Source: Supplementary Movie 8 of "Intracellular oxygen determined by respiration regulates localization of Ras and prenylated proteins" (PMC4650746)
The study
The authors grow two human prostate cancer cell lines, LNCaP and PC-3, under different oxygen levels, and film where fluorescently tagged prenylated proteins (proteins carrying a lipid anchor) are found in live cells.

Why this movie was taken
It is the time course for Rab5a, a small GTPase involved in vesicle transport. LNCaP cells transiently transfected with EGFP-Rab5a (green, shows where the tagged protein is) are kept in a stage-mounted chamber at 40% O2, 5% CO2 and 37 °C and imaged by laser confocal microscopy. Single panel, green channel only; 19 frames, about 10 min apart, with a printed clock running from 0 to about 3 h. No scale bar. When the oxygen was raised relative to the first frame is not stated. The frames carry no label for the protein; the identification rests on the caption and file order, and another movie in the set shows green H-Ras in the same cell line.

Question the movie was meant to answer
Does the distribution of Rab5a within the cells change during exposure to 40% oxygen, and if so, when and where?

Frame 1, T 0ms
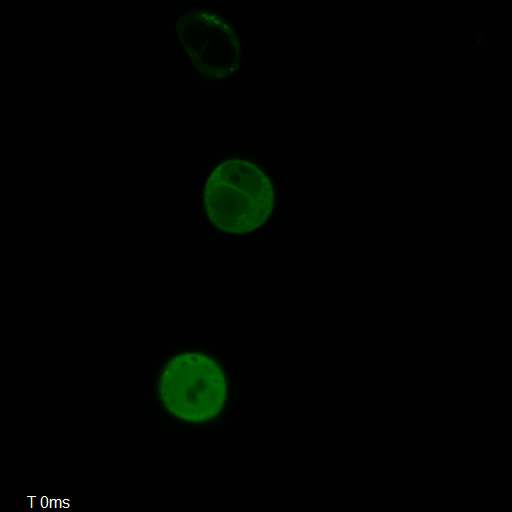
These LNCaP cells carry EGFP-tagged Rab5a, a GTPase that directs the fusion of incoming endocytic vesicles with early endosomes. From other work, Rab5a needs geranylgeranyl lipids on its C-terminus to hold membrane. In its GTP form it sits on endosomes, and in its GDP form the chaperone GDI extracts it into the cytosol. A well-anchored pool should therefore appear as cytoplasmic puncta with a dark nucleus, whereas a soluble, possibly unprenylated fusion protein would spread through the cytosol and could slowly enter the nucleus. The experiment asks whether 40% oxygen shifts this balance.

At the start, the three rounded cells differ. The brightest holds Rab5a almost uniformly in cytoplasm and nucleus, sparing only two joined nucleolus-like bodies and small peripheral vacuoles; a few faint specks at its edge may be endosomes. The middle cell is also largely diffuse, with weaker signal in two nuclear compartments, probably two nuclei or lobes, separated by a thin strip of cytoplasm. The dimmest cell excludes Rab5a from its large central region, probably the nucleus, and concentrates it in granular patches in the cytoplasmic rim.

Most visible Rab5a thus looks soluble. Overexpression outrunning the prenylation machinery or GDI could explain this as well as limited lipid supply, and one frame cannot separate them.

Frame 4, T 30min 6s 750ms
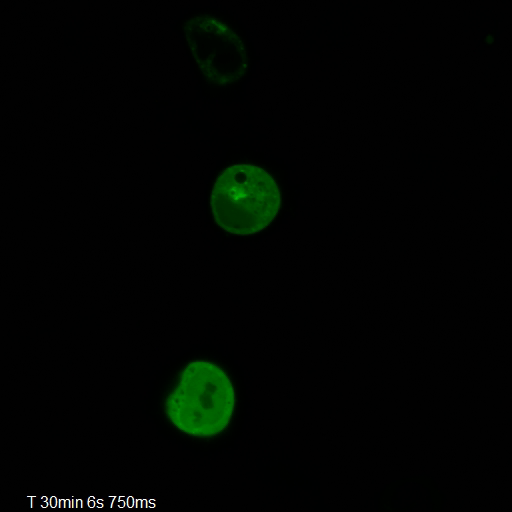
Rab5a is gathering locally in the middle cell while its soluble pool also brightens, by about a fifth, so the cluster does not form at visible expense of the cytosol. A small focus near the upper nuclear compartment at about 10 min becomes, by 30 min, a bright irregular cluster against the remaining nuclear compartment. This probably reflects endosomes carrying membrane-bound Rab5a, perhaps drawn along microtubules toward the cell centre, though aggregated fusion protein could look similar. The second nuclear compartment has left view, so rotation or a focal shift may have exposed some of the cluster. By 20 min a round vacuole excluding Rab5a also appears; it lacks a clear Rab5a rim, so it is not obviously an enlarged early endosome.

The brightest cell bulges on one side, then becomes notched, suggesting active cortical remodelling. Its Rab5a brightens similarly but remains diffuse, only modestly weaker in the nucleus than in the cytoplasm. The dimmest cell keeps its rim patches and dark centre, and by 30 min one small ring of Rab5a around a dark lumen appears in the rim, as expected of an early endosome. A new cluster is therefore confined to one cell so far, and without a lower-oxygen control it cannot be assigned to 40% oxygen.

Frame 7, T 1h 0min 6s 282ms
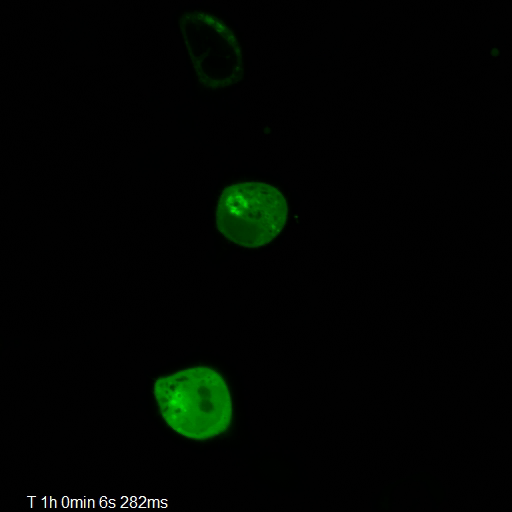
Rab5a now also gathers beside the nucleus in the brightest cell, so redistribution is no longer confined to one cell. A bright juxtanuclear focus appears there by 40 min, in the bulging, vacuole-rich cytoplasm. It is weak at 50 min and strong again at 1 h, as a granular patch between vacuoles. Total fluorescence dips at 50 min in both brighter cells and one nucleolus-like body leaves view, so a focal shift probably explains much of this fluctuation.

In the middle cell, the cluster grows and by 1 h opens into bright granules arranged in a ring around a darker core, with a few puncta near the opposite edge. This favours endosomal membranes over shapeless aggregate. In other cells, excess active Rab5 promotes endosome fusion and enlargement, which might be happening here. The large vacuole is gone from view, and many smaller ones crowd the cytoplasm.

The diffuse pool, including Rab5a in the brightest nucleus, remains and keeps brightening, so recruitment is partial. The dimmest cell keeps its granular rim, with a small Rab5a ring at 50 min.

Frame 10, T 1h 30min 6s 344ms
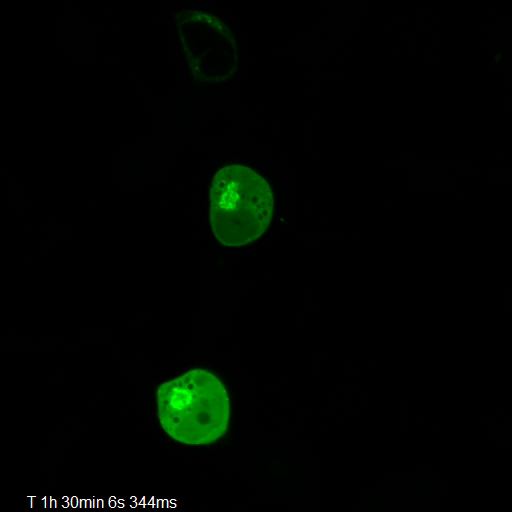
Rab5a is still accumulating and consolidating beside the nucleus in both brighter cells, and because the patch persists from 1 h to 1 h 30 min it looks like a lasting compartment rather than endosomes crossing the focal plane. In the middle cell, the ring closes and its granules pack into a convoluted, ribbon-like body against the nucleus; its excess over the cytosol reaches about 11% of the cell's fluorescence. The scattered puncta near the opposite edge mostly fade. The brightest cell's loose patch tightens into a coiled knot holding about 6%, up from 2 to 3% at 1 h.

This could be early or recycling endosomes gathered by dynein, which drives most long inward runs of Rab5 endosomes in other work (PMC3167862). The ribbon form also suggests Golgi, which might receive overexpressed Rab5a. H-Ras would label Golgi too, but it is enriched at the plasma membrane (PMC8010249), and these cells show no bright outline, which argues against a mix-up. The earlier idea of endosome enlargement weakens: the lumens do not expand, and most of the now distinct vacuoles lack a clear Rab5a rim.

Diffuse Rab5a persists, including in the nuclei. The dimmest cell dims slightly but keeps rim puncta without forming a comparable cluster, so the response remains uneven and its link to oxygen unproven.

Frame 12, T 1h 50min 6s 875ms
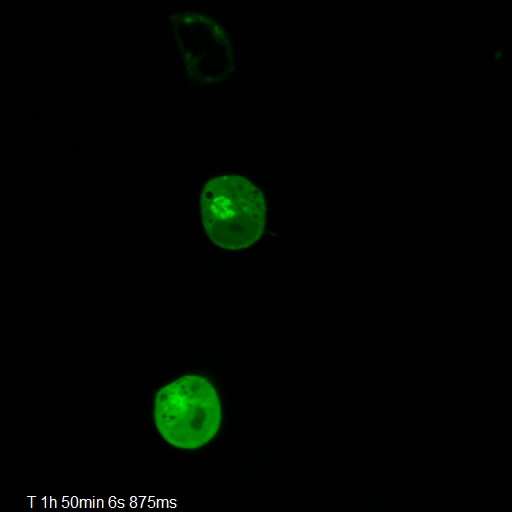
The juxtanuclear Rab5a compartment endures in both brighter cells but changes shape, as expected of dynamic membranes rather than inert aggregate. In the middle cell it stays compact to 1 h 40 min, then opens into looped ribbons along the nucleus by 1 h 50 min, with small fragments appearing in the cytoplasm beside it. Tubules may be separating or fusing, though a tilted section through one network could look the same. A neighbouring vacuole appears larger but gains no strong Rab5a coat.

In the brightest cell, the knot holds to 1 h 40 min, then looks looser and fainter against the diffuse pool. The nucleolus-like body becomes two-lobed and nearby vacuoles blur at the same time, so the cell has probably shifted through the focal plane; Rab5a release from membrane is not established.

The dimmest cell's puncta merge into fewer, coarser rim patches, perhaps by endosome clustering, without a central cluster. Diffuse nuclear Rab5a persists in the brighter cells, so membrane recruitment remains partial.

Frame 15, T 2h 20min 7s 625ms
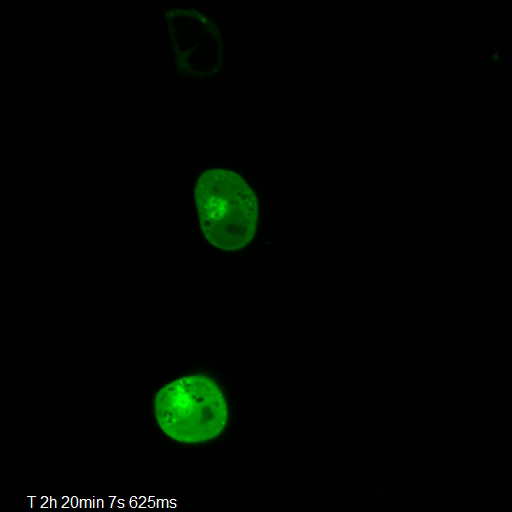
Rab5a stays concentrated on the juxtanuclear membranes of both brighter cells, and those membranes keep rearranging. In the brightest cell the patch is faint at 2 h, then strong and broad at 2 h 10 min and 2 h 20 min. Its earlier fading therefore was not lasting release. At 2 h the middle cell's compartment also shrinks and the dimmest cell darkens, and all three cells brighten again together at 2 h 10 min, so a shared focal shift explains this better than release and fresh recruitment. A few peripheral specks, perhaps endosomes, appear in the brightest cell by 2 h 20 min.

In the middle cell the compartment is compact at 2 h, forms a ring of loops around a darker core at 2 h 10 min, and is granular again at 2 h 20 min as the cell elongates. A ring could be endosomes surrounding the centrosome, though Golgi remains possible. Vacuoles shift without gaining clear Rab5a coats.

The dimmest cell holds Rab5a in a few elongated bright rim patches at 2 h 10 min, so its coarse clustering continues; most fade by 2 h 20 min, perhaps through defocus or bleaching. Diffuse Rab5a, including nuclear signal, persists in the brighter cells.

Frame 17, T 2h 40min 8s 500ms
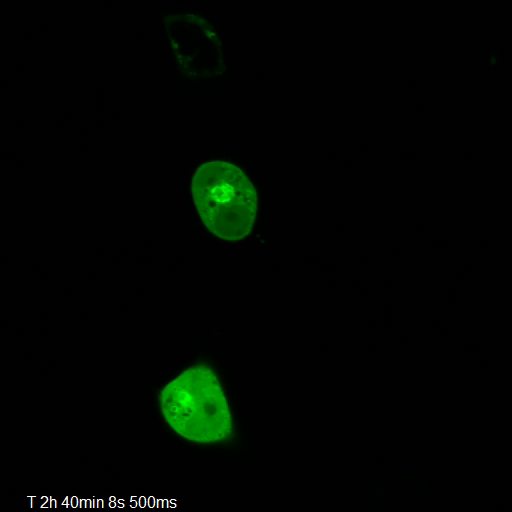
The Rab5a membranes in the middle cell return to an arrangement seen before: granular at 2 h 20 min, they pack into a tight convoluted body at 2 h 30 min and form a ring of loops beside the nucleus by 2 h 40 min, much like the ring at 2 h 10 min. A second weaker compartment with its own nucleolus-like body now lies beyond them, probably the second nucleus or lobe seen at the start, so the membranes occupy the cleft between two nuclear compartments. The recurrence and position suggest one lasting structure that flexes or turns through the optical section, fitting membranes held around a microtubule-organising centre, though this does not separate endosomes from Golgi.

The brightest cell becomes still more angular, probably through cortical contraction or local adhesion. Its Rab5a patch stays strong to 2 h 30 min, then looks smaller beside clustered vacuoles. One small vacuole now seems to have a bright rim, possibly Rab5a on an endosome, or just surrounding bright membrane. The nucleolus-like body also shrinks, so a focal shift may contribute.

The dimmest cell's rim puncta reappear on both sides, making bleaching an unlikely sole cause of their earlier fading, although the cell's total signal stays about a third below its 1 h level. Diffuse and nuclear Rab5a persist in the brighter cells, so there is no further overall shift to membranes.

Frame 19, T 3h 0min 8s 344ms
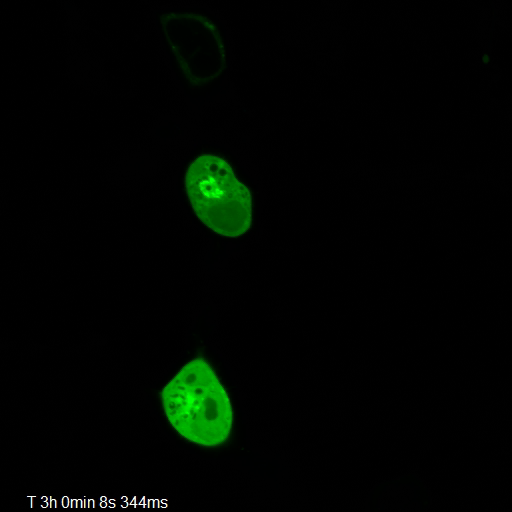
Rab5a ends the recording with its juxtanuclear membrane pool steady in the middle cell but smaller in the brightest one, within a diffuse pool that still reaches the nuclei. In the middle cell, the loops become lobed at 2 h 50 min, then form an open ring around one small dark core by 3 h, holding about 9 to 10% of the cell's fluorescence above the cytosol. The core falls slightly below the cytosol despite glare from the loops, so it is more probably an enclosed vacuole than cytosol around a centrosome, which weakens my earlier centrosome reading of the ring. Two other vacuoles near the far pole lack Rab5a coats.

In the brightest cell, a compact looped patch at 2 h 50 min breaks into streaks between crowded, often rod-shaped dark bodies by 3 h; some of these may be mitochondria rather than vacuoles. The patch's excess falls from about 3% to 1%. The two-lobed nucleolus-like body has returned, so changing focal depth may contribute, and lasting dispersal is not established. The cell tapers to a tip, perhaps adhering there. The dimmest cell's puncta fade again, leaving a smoother rim with fine specks.

The main redistribution therefore came within the first 90 min and was partial. Soluble Rab5a in both brighter cells has meanwhile nearly doubled since the start, so the cytosol was not emptied onto membranes. Attributing either change to oxygen needs a control.

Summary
Rab5a cycles between cytosol and membranes. From other work, geranylgeranyl lipids anchor it, GTP loading keeps it on early endosomes, and GDI extracts the GDP form (PMC6548291). When statins block prenylation, Rab5-GFP becomes diffuse and nuclear (PMC6882895). EGFP-Rab5a in these LNCaP cells therefore reports both soluble and membrane-held pools.

At 0 min, Rab5a is largely diffuse in the two brighter cells and enters their nuclei, while the dimmest cell excludes it from its centre and holds granular rim patches. A focus forms beside the nucleus in the middle cell from about 10 min and is a bright cluster by 30 min. The brightest cell gains one by 40 min, weak at 50 min and clear at 1 h. Both grow until 1 h 30 min, when their excess over the cytosol is about 11% and 6% of each cell's fluorescence. The middle cell then holds about 7 to 11%, rearranging as granules, ribbons and rings, while the brightest cell's patch dips at 1 h 50 min to 2 h, recovers, and shrinks to about 1% by 3 h. Shared dimming of all three cells at 2 h shows that focal shifts cause some of this. The compartments are probably clustered endosomes or Golgi. Soluble and nuclear Rab5a remains and brightens, so recruitment is partial, and the dimmest cell never forms a comparable cluster.

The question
This movie answers partly. Rab5a distribution does change during the recording: in two of three cells it gathers beside the nucleus, beginning at about 10 min and 40 min and reaching its greatest extent near 1 h 30 min. Comparing 0 min with 1 h 30 min shows this best; later frames show persistence with rearrangement in the middle cell and a smaller patch in the brightest, not a continuing shift. Rotation or focal change may have exposed some of the compartment. The movie cannot attribute the change to 40% oxygen, because it has no constant-oxygen control, the time of the oxygen rise is unstated and only three cells are followed. The protein's identity rests on the caption, although the lack of a bright plasma membrane argues against H-Ras, which is enriched there (PMC8010249).

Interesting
First, cytosolic fluorescence rises about 1.8-fold in both brighter cells between 0 min and 3 h, while the dimmest ends about 30% below its start, so detector gain is not the cause. Another movie of the set, of a protein that outlines the plasma membrane, also brightens, so the rise is not peculiar to Rab5a. EGFP needs oxygen to mature (PMC3439463), so new fluorescence may partly reflect chromophore maturation, but continuing synthesis after transfection is as likely. Newly made Rab5a could also supply the membrane pool without any release from the cytosol. Confidence in the rise is high, in its cause low. Test with cycloheximide, unprenylated EGFP-Rab5a and z-stacks.

Second, nuclear signal accompanies high expression: nuclear Rab5a is 90 to 100% of cytosolic in the brightest cell, about 60 to 90% in the middle one and near background in the dimmest. Excess Rab5a may outrun prenylation or GDI. Confidence is low with three cells. Test by relating expression to membrane fraction, adding geranylgeraniol, and comparing a cysteine-deleted mutant.

Third, the direction is unexpected if 40% oxygen acts as an oxidant, because oxidative stress in other cells partly releases Rab5 from endosomes through GDI (PMC2043495), whereas here Rab5a gathers. The middle cell's compartment repeatedly forms rings, at 1 h, 2 h 10 min, 2 h 40 min and 3 h, and late in the movie lies between two nuclear compartments, while most nearby vacuoles lack Rab5a coats. One membrane network may be flexing around a fixed site. Confidence is moderate for persistence, low for identity. Test with EEA1, GM130, LAMP1, mitochondrial and lipid-droplet markers, plus nocodazole and a constant-oxygen control.

